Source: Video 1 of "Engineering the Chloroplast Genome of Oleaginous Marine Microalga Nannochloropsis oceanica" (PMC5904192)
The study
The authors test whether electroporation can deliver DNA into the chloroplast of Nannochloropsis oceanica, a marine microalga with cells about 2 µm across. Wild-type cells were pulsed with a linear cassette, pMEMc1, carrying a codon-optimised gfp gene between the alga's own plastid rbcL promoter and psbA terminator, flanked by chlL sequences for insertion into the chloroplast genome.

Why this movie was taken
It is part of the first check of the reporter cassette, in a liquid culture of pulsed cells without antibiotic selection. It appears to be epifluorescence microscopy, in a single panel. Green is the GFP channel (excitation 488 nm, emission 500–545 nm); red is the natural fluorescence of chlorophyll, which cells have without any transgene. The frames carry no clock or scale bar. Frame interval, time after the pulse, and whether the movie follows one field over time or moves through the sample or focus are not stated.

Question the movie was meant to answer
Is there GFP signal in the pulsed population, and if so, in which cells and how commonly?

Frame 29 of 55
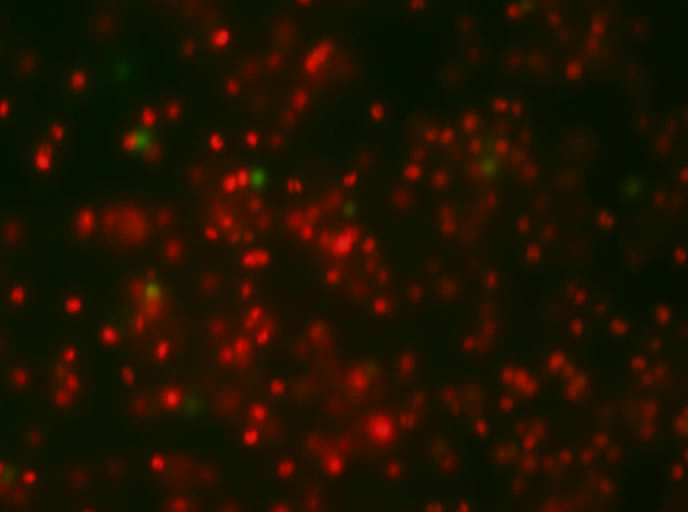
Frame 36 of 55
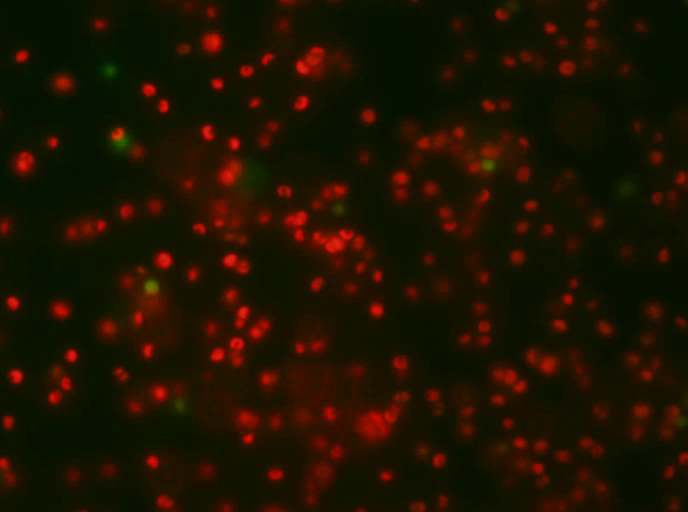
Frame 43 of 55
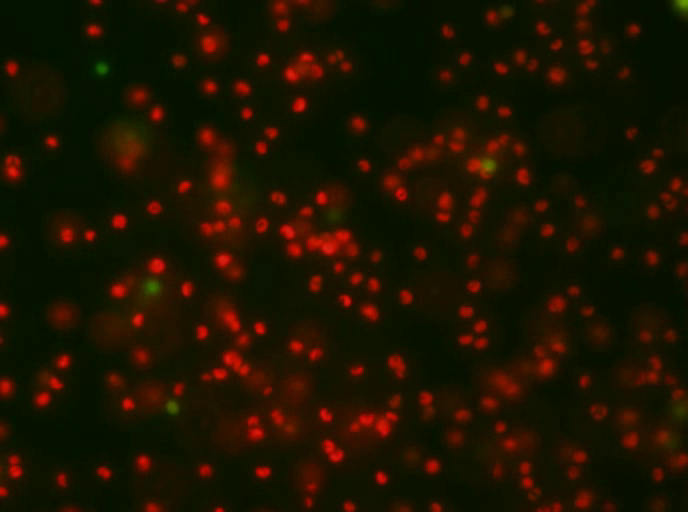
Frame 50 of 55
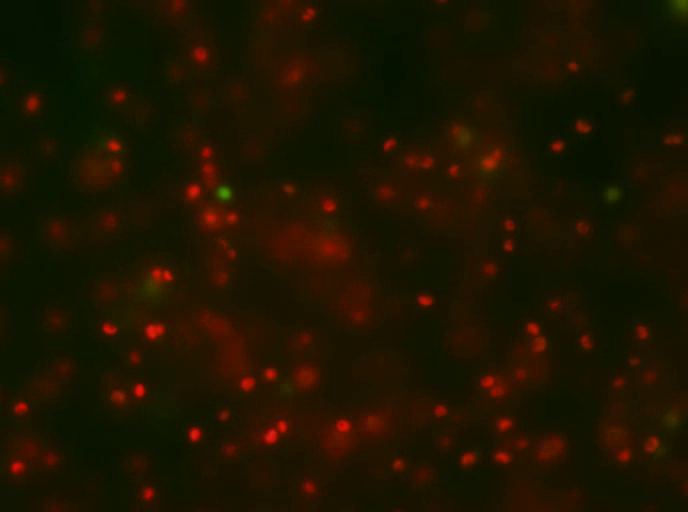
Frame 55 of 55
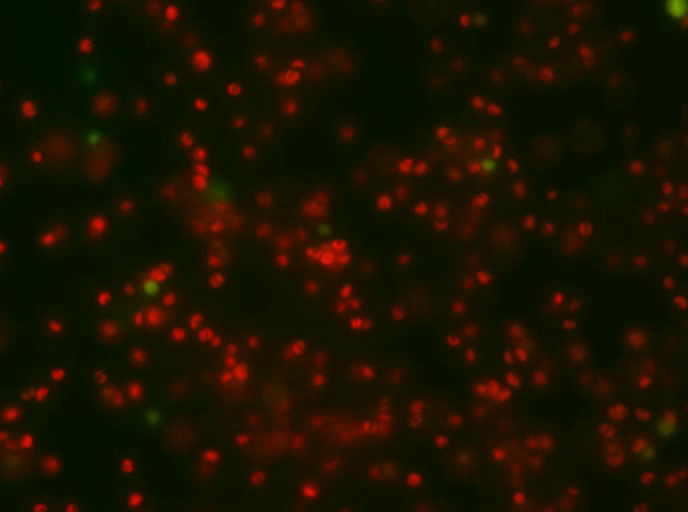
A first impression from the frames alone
A ring-shaped plastid may carry weak GFP-channel signal within its own outline. Frames: in the close-ups this cell keeps a ring-like chlorophyll outline while its interior and one side show weak GFP-channel signal. Nearby plastids in similar focus show almost pure chlorophyll. Inference: this may be closer to the pattern expected of plastid GFP (both signals in one organised plastid) than the bright, pigment-poor bodies followed in the notes. A ring is also how a cup-shaped plastid looks end-on, so the weak signal could lie in the cytoplasm or at the red body inside the cup. The notes did not follow this cell.

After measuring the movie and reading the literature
Faint green signal in one algal cell
One chlorophyll-bearing algal cell is the greenest for its red brightness among the 24 comparable cells that could be followed, but the signal is faint, lies at the end of a continuous spread, and without a no-DNA control cannot be told from natural glow, blur or an overlapping cell.

What the claim most needs is missing: raw separate channels, pulsed cells without DNA, and a depth stack. The cause is therefore untested. What follows concerns one cell in one movie.

The cell is there, drifting from about (555,344) to (536,346) in frames 44-52 beside a bright plastid. Its green excess appears in 9 of 9 frames, 8.5-11.8 counts over a background SD near 0.85. Averaged over those frames its green/red ratio is 0.102. None of 24 tracked cells of similar red brightness equals that, although 4 of 24 reach 70% of it, and 1 of all 40 tracked cells exceeds it. In single frames up to two matched cells equal it, and it lies only 2-3 robust SD from the trend. It is the top of a continuous spread, not a separate class.

The geometry was overstated. The chlorophyll dip is shallow and partly enclosed; the aligned mean is a crescent. Green is not highest in the hole in any frame. Its displacement to one side is real in the pixels but uninformative, since 19 of 40 cells show as much.

Two results complicate every account. Ordinary plastids gain ratio when blurred: the C-shaped neighbour goes from 0.04 to 0.10-0.13. And at frames 53-55 red at the green position halves while green stays nearly constant, as blur or an overlapping object would produce.

The source paper cites the movie only as showing expression, and allows for nuclear expression. Figure 2A shows mostly orange-brown unmarked cells; Figure 2B shows three strongly coincident GFP cells. No panel or supplement shows no-DNA cells.

The nearest known result is PMC11211512: untransformed N. oceanica has a plastid-adjacent red body that is green at nearly this band. It makes natural green signal expected here. It does not match simply: this patch is 11.5 px wide, where a simulated compact body gives 5-8 px. Plastid-targeted eGFP in this species can overlap chlorophyll fluorescence completely, which this cell neither clearly shows nor excludes.

Judgement: excess real; "interior" not supported; cause undetermined. Diffuse or blurred autofluorescence about 48%, overlapping object 20%, optics and compression 17%, weak plastid GFP 15%. With these frames alone, this cell should not be scored as a transformant.

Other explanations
1. A second, faint green object at another depth, about 20%. For: in frames 53-55 red at the green position falls to 44-45 from 81-93 (frames 46-52) while green stays 6.9-9.0, and the patch is as wide as the green bodies. Against: green and red keep a similar offset through frames 44-52, and ordinary cells also gain ratio on defocus.

2. Bleed-through plus focus- and colour-dependent blur and compression, about 17%. For: the C-shaped neighbour goes from 0.04 in focus to 0.10-0.13 out of focus; ordinary plastids show a green checkerboard. Against: 0 of 24 matched cells average the target's ratio, and its edge sharpness is not lower than theirs by the filter used (a loose filter).

3. Weak plastid GFP, about 15%. For: green overlaps the chlorophyll crescent and spans the cell; the green-red offset is ordinary; the confocal panel shows GFP on chlorophyll in three cells. Against: very dim, part of a continuous spread, red-green correlation inside the cell only 0.11-0.77 against 0.61-0.89 in the C-shaped neighbour, and no no-DNA control.

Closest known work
Nearest: PMC11211512 (opened passages). N. oceanica red body, adjacent to the plastid, green autofluorescent at 488 nm / 495-550 nm, shed after division. Same: species, nearly the same green band, green beside a plastid. Differs: a body of 400 nm or less, whereas this patch is wider; no electroporation. Left as new: only that a diffuse faint green cell occurs in this pulsed culture, cause unknown.

PMC10157934 (opened): in N. oceanica free eGFP is cytosolic without overlap with plastid fluorescence; NoZEP2-eGFP overlaps it completely; NoZEP1-eGFP is blob-like. Differs: fusion constructs, selected lines, confocal.

PMC3247844 (opened): green autofluorescence of non-viable Synechocystis. Differs: cyanobacterium, chlorophyll lost.

PMC4368691 (opened): abstract notes that chloroplast fluorescence can influence observation of fluorescent proteins in microalgae.

PMC6515666 (opened): N. salina plastid targeting; no comparable image in the passages read.

PMC1855647: tried, not available.

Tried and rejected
Noise alone: rejected (9 of 9 frames, about 10-14 times background SD).

Halo from a bright green body: unlikely; the brightest green within 20 px is about 11 counts, the cell itself.

My first claim that one-sided green favours a red body: withdrawn; 19 of 40 cells have as large an offset.

Compact in-focus red body: poor fit on size.

Green filling a closed ring: not supported.

The automatic tracker jumped to other cells for this target outside frames 44-52; those values were dropped and hand-set positions used.

